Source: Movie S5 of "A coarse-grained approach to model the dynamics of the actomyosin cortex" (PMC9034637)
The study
The authors build a simplified computer model of the actin and myosin layer under the cell membrane, and compare it with live imaging of Drosophila egg chambers in which the attachment of actin to the membrane is altered through integrins.

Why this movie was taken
It is the experimental condition; a separate movie shows the control. Follicle cells of a cultured egg chamber, dissected from an adult female, overexpress both subunits (αPS1 and βPS) of the PS1 integrin under the traffic jam-Gal4 driver. Green is Ubi-LifeAct-GFP, a live marker of F-actin. Single panel, one colour, showing the basal surface of the cells. By the methods, 11 to 12 confocal planes 0.42 µm apart were taken every 30 s for up to 1 h; the movie is probably a maximal projection of these planes, but this is not stated for the file. The file has 99 frames; no clock or scale bar is visible in the first and last frames.

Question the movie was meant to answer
How does the F-actin at the basal side of follicle cells with extra integrin behave over time?

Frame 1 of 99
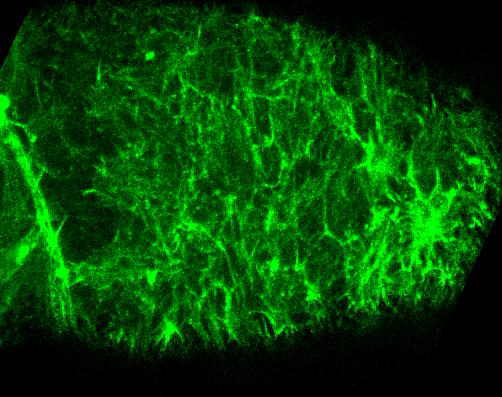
The follicle cells form a single-layered epithelium around the germline, their basal surfaces facing the basement membrane that encases the egg chamber. In normal mid-oogenesis chambers, known from other work, cells lay parallel actin bundles across their basal side, transverse to the chamber's long axis. Non-muscle myosin II pulls on them in pulses lasting several minutes, and PS integrins, through talin, anchor them to the matrix. That tension helps the egg elongate. Here the cells make extra αPS1 and βPS, which should give the cortex more attachment sites, so the test is whether stronger anchoring changes how actin gathers, moves and disperses.

LifeAct shows F-actin very unevenly organised at the start. Some cells near one end keep roughly parallel bundles, mostly across the long axis, but many others carry a loose mesh of short, bent filaments. Beside the bundles, F-actin is concentrated in a dense star with radiating arms, and smaller stars lie elsewhere. Such asters could form where myosin draws filaments toward a focus, or where adhesions cluster; one frame cannot separate these. The thick cable at the opposite end probably marks the front edge of the columnar follicle cells, where they meet the flattened cells over the nurse cells; the control chamber has a similar cable at that border, and a supracellular actomyosin ring at the leading edge of these cells is known (PMC10112906). The bundled end would then be posterior. Pulsing cannot be judged yet.

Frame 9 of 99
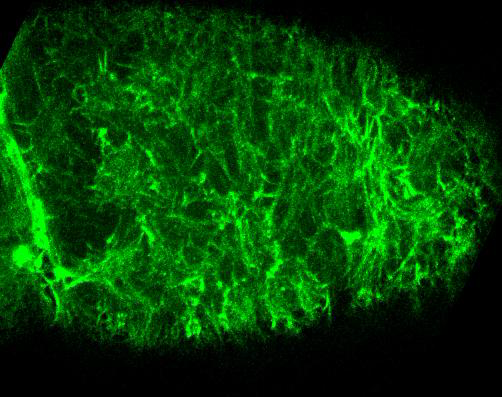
The follicle cells gather basal F-actin into asters and release it again within about four minutes, each cell on its own schedule. The dense star near the bundled end stays compact for most of the interval, then thins and gives way to curved bundles. Toward one flank, a small star swells into a broad aster, then loosens into a mesh with its F-actin mostly at the margin; another star in mid-epithelium lasts only about a minute. Nearby filaments stay sharp, so focal drift alone is an unlikely cause.

This turnover weakens the idea that the asters are fixed adhesion clusters. More probably, myosin pulls filaments inward until disassembly or loss of tension frees them, though myosin is not labelled and adhesions could also turn over. Extra integrin has evidently not frozen the cortex. Beside the dispersing star, F-actin now runs as longer, roughly transverse bundles, so aster and bundle may be interchangeable states. Whether asters recur rhythmically is still open.

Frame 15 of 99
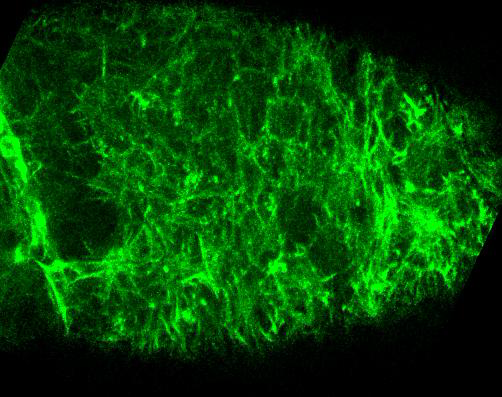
The follicle cells can rebuild a dense aster quickly after losing one. Near the bundled end, about where the earlier star dissolved, curved bundles first loosen into a mesh, and within about 30 seconds F-actin gathers into a compact focus. It then relaxes more slowly: over the next two minutes the core softens, with arms spreading outward, but it has not dispersed. Fast gathering and slow release fit a burst of contraction followed by loosening of the network, though rapid local polymerisation could also contribute. If this is the same cell, it is the first sign of recurrence; one repeat does not establish a rhythm.

Neighbours act independently. A triangular F-actin patch, apparently where cells meet, shrinks away within two minutes, while transverse bundles beside the aster thicken, briefly passing through a focus of their own. That supports aster and bundle as interchangeable states. The F-actin-poor region near the thick cable stays sparse, so not every area is cycling.

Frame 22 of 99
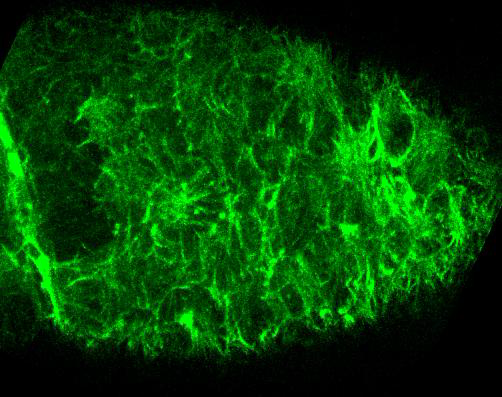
The follicle cells near the bundled end convert parallel bundles into a converging network. Long transverse bundles persist for about a minute, then F-actin draws together beside an F-actin-poor oval, and by the end it fans out from there. Myosin pulling on unevenly anchored filaments would produce this. The oval widens while its F-actin rim persists, so the network may be opening as filaments are pulled to its edge, though a cell outline could look similar.

The neighbouring aster loses its core within about 30 seconds, so release can be fast, contrary to my slow-release reading. F-actin concentrates there again about two minutes later, then loosens into curved bundles. In mid-epithelium a cluster disperses, and a broader aster with radiating arms forms nearby about three minutes later. This supports recurrence, without establishing a regular period. A compact focus on one flank stays put throughout; it may be a more stable adhesion site, but adhesions are unlabelled.

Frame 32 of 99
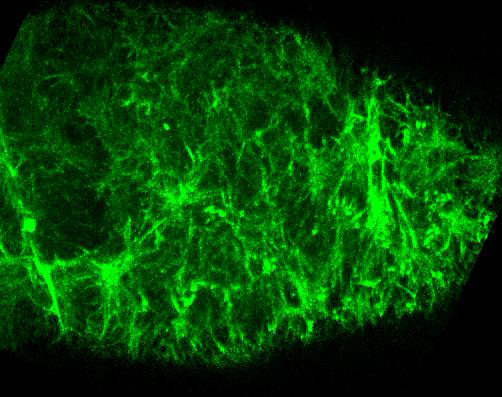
The follicle cells near the bundled end pull their converging network back into long transverse bundles over about five minutes, reversing the earlier conversion. Straight bundles reappear within a minute, then thicken into a cable that splays into several strands and ends with a dense patch at its base. The F-actin-poor oval loses its rim, so it was a transient gap in the network rather than a fixed cell outline.

Between the bundles and the tip, the recurring aster condenses again within a minute near its earlier place, spreads, and breaks into dots and short curved filaments. As it fades, F-actin gathers about one aster's width closer to the tip, so contraction moves to an adjoining area, perhaps a neighbouring cell. A compact patch on the other side of the bundles lasts until about three minutes, then frays into short parallel rods, as if a contracted cluster were losing its cross-links.

The mid-epithelial aster loosens and re-gathers in nearly the same place two to three minutes later, strengthening the case for recurrence. A star also builds at the margin of the sparse region, joined by strands to the thick cable. The flank focus I called stable dims, returns and finally opens into a curved strand, which weakens the fixed-adhesion reading.

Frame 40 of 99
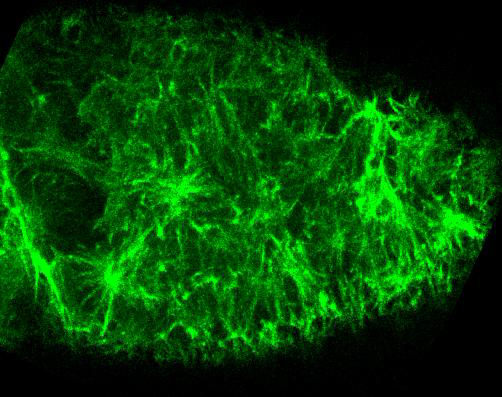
The follicle cells near mid-epithelium, the sparse region and the tip each release an aster and rebuild it in nearly the same place within four minutes, the strongest evidence yet for local recurrence. The mid-epithelial aster disperses by about 1.5 minutes, is dense again a minute later, then spreads its arms. The star beside the sparse region thins to strands and regathers a minute or so after that one; fine filaments now radiate from it as if anchored around its margin. The tip aster condenses, frays and recondenses on its own timing. Such repeats fit local myosin pulses acting on a persistently tethered network, though neither myosin nor adhesions are labelled, and a fixed period is not shown.

The transverse cable survives while its basal patch dissolves into long strands, then reclusters: extra integrin may stabilise some bundles without preventing turnover. Faint filaments now cross the upper sparse region, so it is not as inert as I suggested.

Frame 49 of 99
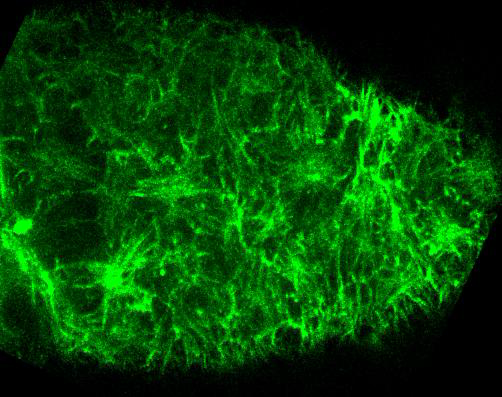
The follicle cells release their asters again, but what replaces each one differs, so gathering is not a fixed programme. At the base of the transverse cable, the F-actin patch tightens for about 30 seconds, then breaks up within a minute. Long strands fan out in its place, and no comparable patch has re-formed by the end. Sudden loss of cross-linking or contractile tension would explain such a collapse. The cable persists as looser, separate strands, so it is only relatively stable.

The tip aster thins, recondenses about three minutes after its previous peak, and loosens again. The star beside the sparse region fades to a strand over two minutes, then rebuilds a dense core with radiating arms in the same place, supporting a persistent tether. The mid-epithelial aster instead becomes bundles aligned roughly along the long axis, perhaps because myosin is now pulling between anchors rather than toward one focus. Extra integrin may favour tethering, but bundle direction remains changeable.

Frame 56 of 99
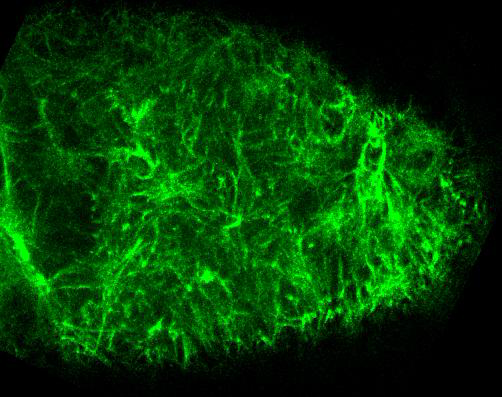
The follicle cells switch asters and bundles in both directions over these three and a half minutes, so neither is an end state. In mid-epithelium, the long-axis bundles draw into a dense aster with radiating arms by about two minutes, then loosen again as F-actin gathers in two patches next to it. The tip aster disperses within a minute, recondenses by two, and is fraying again by the end. The star beside the sparse region loses its core within a minute and leaves a long, straight bundle that persists. Contraction toward one focus probably gives way to tension between separate anchors, although neither myosin nor adhesions are labelled.

The transverse cable narrows to a stalk near the flank, then opens into a loop around an F-actin-poor gap, with strands splaying from its base. Some of its F-actin thus stays bundled while being rearranged, as expected if attachments hold parts of a contractile network; slight drift may exaggerate its shortening.

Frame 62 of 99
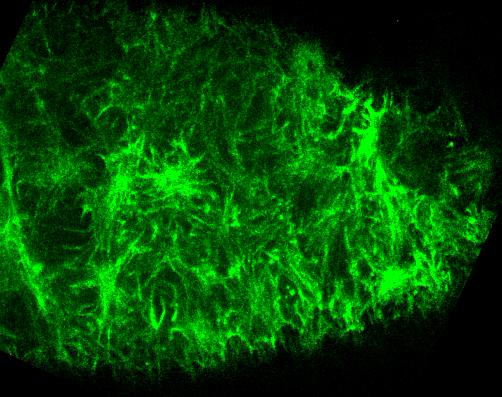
The follicle cells gather F-actin at several separate sites over these three minutes, mostly where it had gathered before. The mid-epithelial network stays loose for about a minute, then condenses over 1.5 minutes into a dense star. Its arms are spreading again by the end. The two patches beside it thin away during this build-up, and a new bundled patch then appears on its sparse-region side. The tip aster, by contrast, stays dispersed, so it has skipped a cycle at its own site. A separate cluster beside it, on the flank away from the transverse cable, peaks at 30 seconds, frays slightly, and is denser again 2.5 minutes after that peak. The long bundle beside the sparse region regains a broad base with radiating strands, so it, too, was a passing state.

At the transverse cable, the loop closes into a compact patch near the flank, while strands persist below it and F-actin thins on its tipward side. Myosin probably draws in the gap's rim against anchored strands, although local assembly could add F-actin. Extra integrin thus appears compatible with repeated contraction around tethered sites; the timing of each site remains its own.

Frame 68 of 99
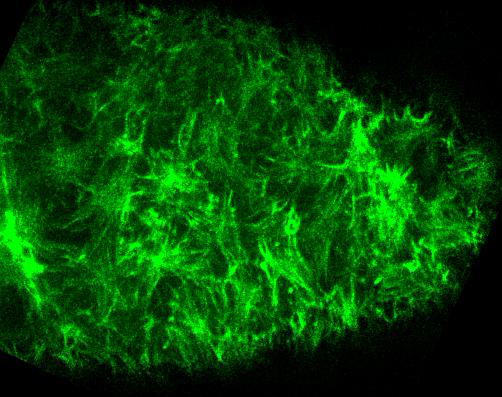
The follicle cells shift contraction to new sites rather than simply repeating at the old ones. Near the flank, the transverse cable's patch broadens for about 1.5 minutes, then opens into strands; as it loosens, a spiky aster condenses on its tipward side within a minute and spreads into a brush of filaments. Myosin activity may have moved to that part of the network, or a neighbouring cell may have started its own pulse; without membrane or myosin labels these cannot be separated.

The cluster on the opposite flank, beside the tip, disperses within 1.5 minutes and has not re-formed by the end; the old tip site also stays loose, which argues against a strict period. The mid-epithelial star loosens into long-axis bundles by one minute, then regathers a smaller core, while a new cluster grows beside it as the star next to the sparse region fades.

F-actin also builds up along the thick cable over these minutes, regaining part of the brightness it lost shortly before. The cable at the front edge of these cells therefore turns over like the rest of the basal network, though its changes are smaller.

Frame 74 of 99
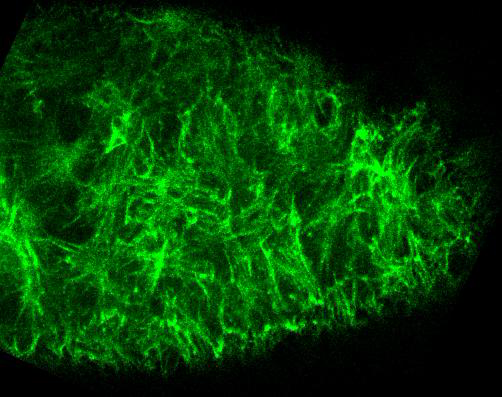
The follicle cells release most of their dense foci over these three minutes and spread that F-actin into bundles, with neighbouring asters opening along different axes. In mid-epithelium, one aster loosens within a minute into long-axis strands and only weakly regathers. The one beside it narrows into a transverse spindle that persists and thickens. Where filaments are anchored probably decides the direction of pull once contraction toward a focus eases; anchors and myosin are unlabelled.

Tipward of the flank patch, the brush lengthens into curved transverse bundles within about 1.5 minutes, then converges on the patch again. A compact cluster near the sparse region instead tightens, then opens into a small triangular frame, as if pulled between a few attachments.

The thick cable splits into parallel strands and dims within about 1.5 minutes, reversing its build-up. This front-edge cable is thus made of several bundles that can separate, as if it too were losing tension or cross-links. The near-simultaneous releases could be chance rather than coordination.

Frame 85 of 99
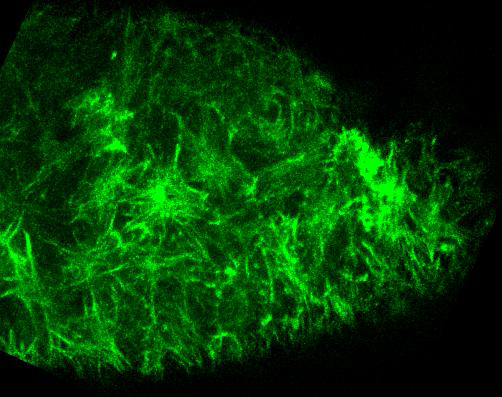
The follicle cells near the flank build the densest sustained F-actin mass so far, while other foci keep forming and dissolving. The flank patch first thickens around a small gap, fills in over about four minutes, then lengthens obliquely into a ragged band across the neighbouring network. Prolonged contraction of anchored filaments could compact F-actin this way, with added polymerisation or slower disassembly helping to keep it dense; LifeAct cannot separate these, and its signal is nearly saturated here. Slow build-up without prompt release contrasts with the earlier brief asters, so turnover times vary locally.

In mid-epithelium, the long-axis strands gather into a dense aster by about three minutes, which loosens within a minute and is dense again 2.5 minutes after its first peak, now with long radiating arms. Beside it the transverse spindle opens, and a star condenses there by about 3.5 minutes and loosens within a minute, close behind its neighbour but not in step. Tipward of these, a converging network becomes a long-axis bundle and disperses, so bundles remain transient too. The thick cable frays into short rods, continuing its decline.

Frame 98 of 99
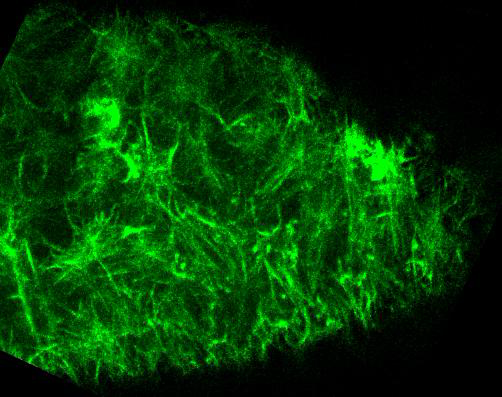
The follicle cells near the flank contract their dense F-actin mass back toward the margin and leave anchored bundles behind. The ragged band opens around gaps within about two minutes, becomes a compact patch by 4.5 minutes, then shrinks slightly while long, roughly transverse strands extend from it. Myosin pulling against distant anchors could produce this, with disassembly thinning the rest; neither is labelled.

The mid-epithelial aster loosens and regathers twice, peaking at about 2.5 and 4.5 minutes, then gives way to bundles as another aster forms nearby. Counting its two previous peaks, the last three intervals are 2 to 2.5 minutes, more even than before but too few to show a clock, and the sequence then stops. Near the sparse region, a loose cluster instead compacts and stays dense for about two minutes. The frayed thick cable draws into a longer bundle, so its decline was reversible.

By the end, cells with extra integrin still remodel basal F-actin vigorously, with asters and bundles interchanging. Stronger attachment may favour this, but this movie alone cannot show it.

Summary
The follicle cells use basal actin, probably pulled by myosin and anchored to the matrix through integrins, as a contractile layer. With extra PS1 integrin, F-actin starts as a mixture of roughly transverse bundles, loose mesh and one dense aster (0 min). By 4 min asters are dispersing and new ones forming, and at about 5 min one rebuilds within 30 seconds. Bundles become a converging network by 10.5 min and return to a long cable by about 15.5 min. Several sites release and rebuild asters by 19.5 min, each on its own schedule. By 24 min one aster has been replaced by long-axis bundles, and around 33.5 min a new aster spreads into a brush beside the flank patch. From about 36 to 42 min F-actin there accumulates into a dense mass, which then compacts toward the margin, leaving long strands (48.5 min). Remodelling is still vigorous at the end. Myosin and adhesions are unlabelled, so the mechanism is inferred.

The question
The movie answers this largely. Basal F-actin in cells with extra integrin stays highly dynamic. It gathers into asters over about 30 seconds to a few minutes, loosens, and often regathers near the same place, interchanging with bundles whose direction varies. Frames 9–15 and 32–40 show release and rebuilding, frames 15–32 bundle-to-network reversal, frame 49 an aster replaced by long-axis bundles, and frames 74–98 the more persistent flank mass. Asynchrony is clear, but a fixed period is not: the mid-epithelial site peaks at intervals from 2 to about 7 minutes. The control movie looks different. Its cells behind the thick border cable keep transverse bundles throughout, and those farther back keep polygonal outlines, with local brightening but no comparable large asters. Behind the cable, local alignment (0 none, 1 perfect) averages 0.24 with extra integrin and 0.55 in the control; over eight minutes the F-actin pattern keeps a correlation of 0.28 against 0.48. This fits an effect of extra integrin on architecture and stability, but it is one chamber each, and stage and magnification may differ.

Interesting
First, asters often re-form near old sites, as in mid-epithelium (frames 23–94) and at the tip (frames 34–53, after which that site stays quiet and another beside it is active). A lasting tether or local Rho activity could seed them; in other work, stronger cell–matrix adhesion raises Rho1 activity and basal myosin, although extra normal βPS alone left the myosin period normal (PMC5399299). I am moderately confident of recurrence, less so that the same cell is involved. Imaging LifeAct with membrane, talin and myosin markers, then inhibiting Rho kinase, would test this.

Second, asters sometimes open into long-axis bundles (frames 49 and 74), across the transverse direction that dominates behind the cable in the control. Anchor placement may override tissue polarity. The reorientation is clear; its cause is a guess. Mapping adhesions and measuring recoil after laser cuts along both axes would test it.

Third, the F-actin-poor region stays mostly dark until about frame 71, then shrinks unevenly and is partly occupied by radiating filaments at frame 98. Its cells may switch to a contractile state late. Tissue drift, about a fifth of the region's width, is too small to explain this alone, but a changed focal plane could contribute, so confidence is low. Cell tracking with a membrane marker and individual z-planes would distinguish these.

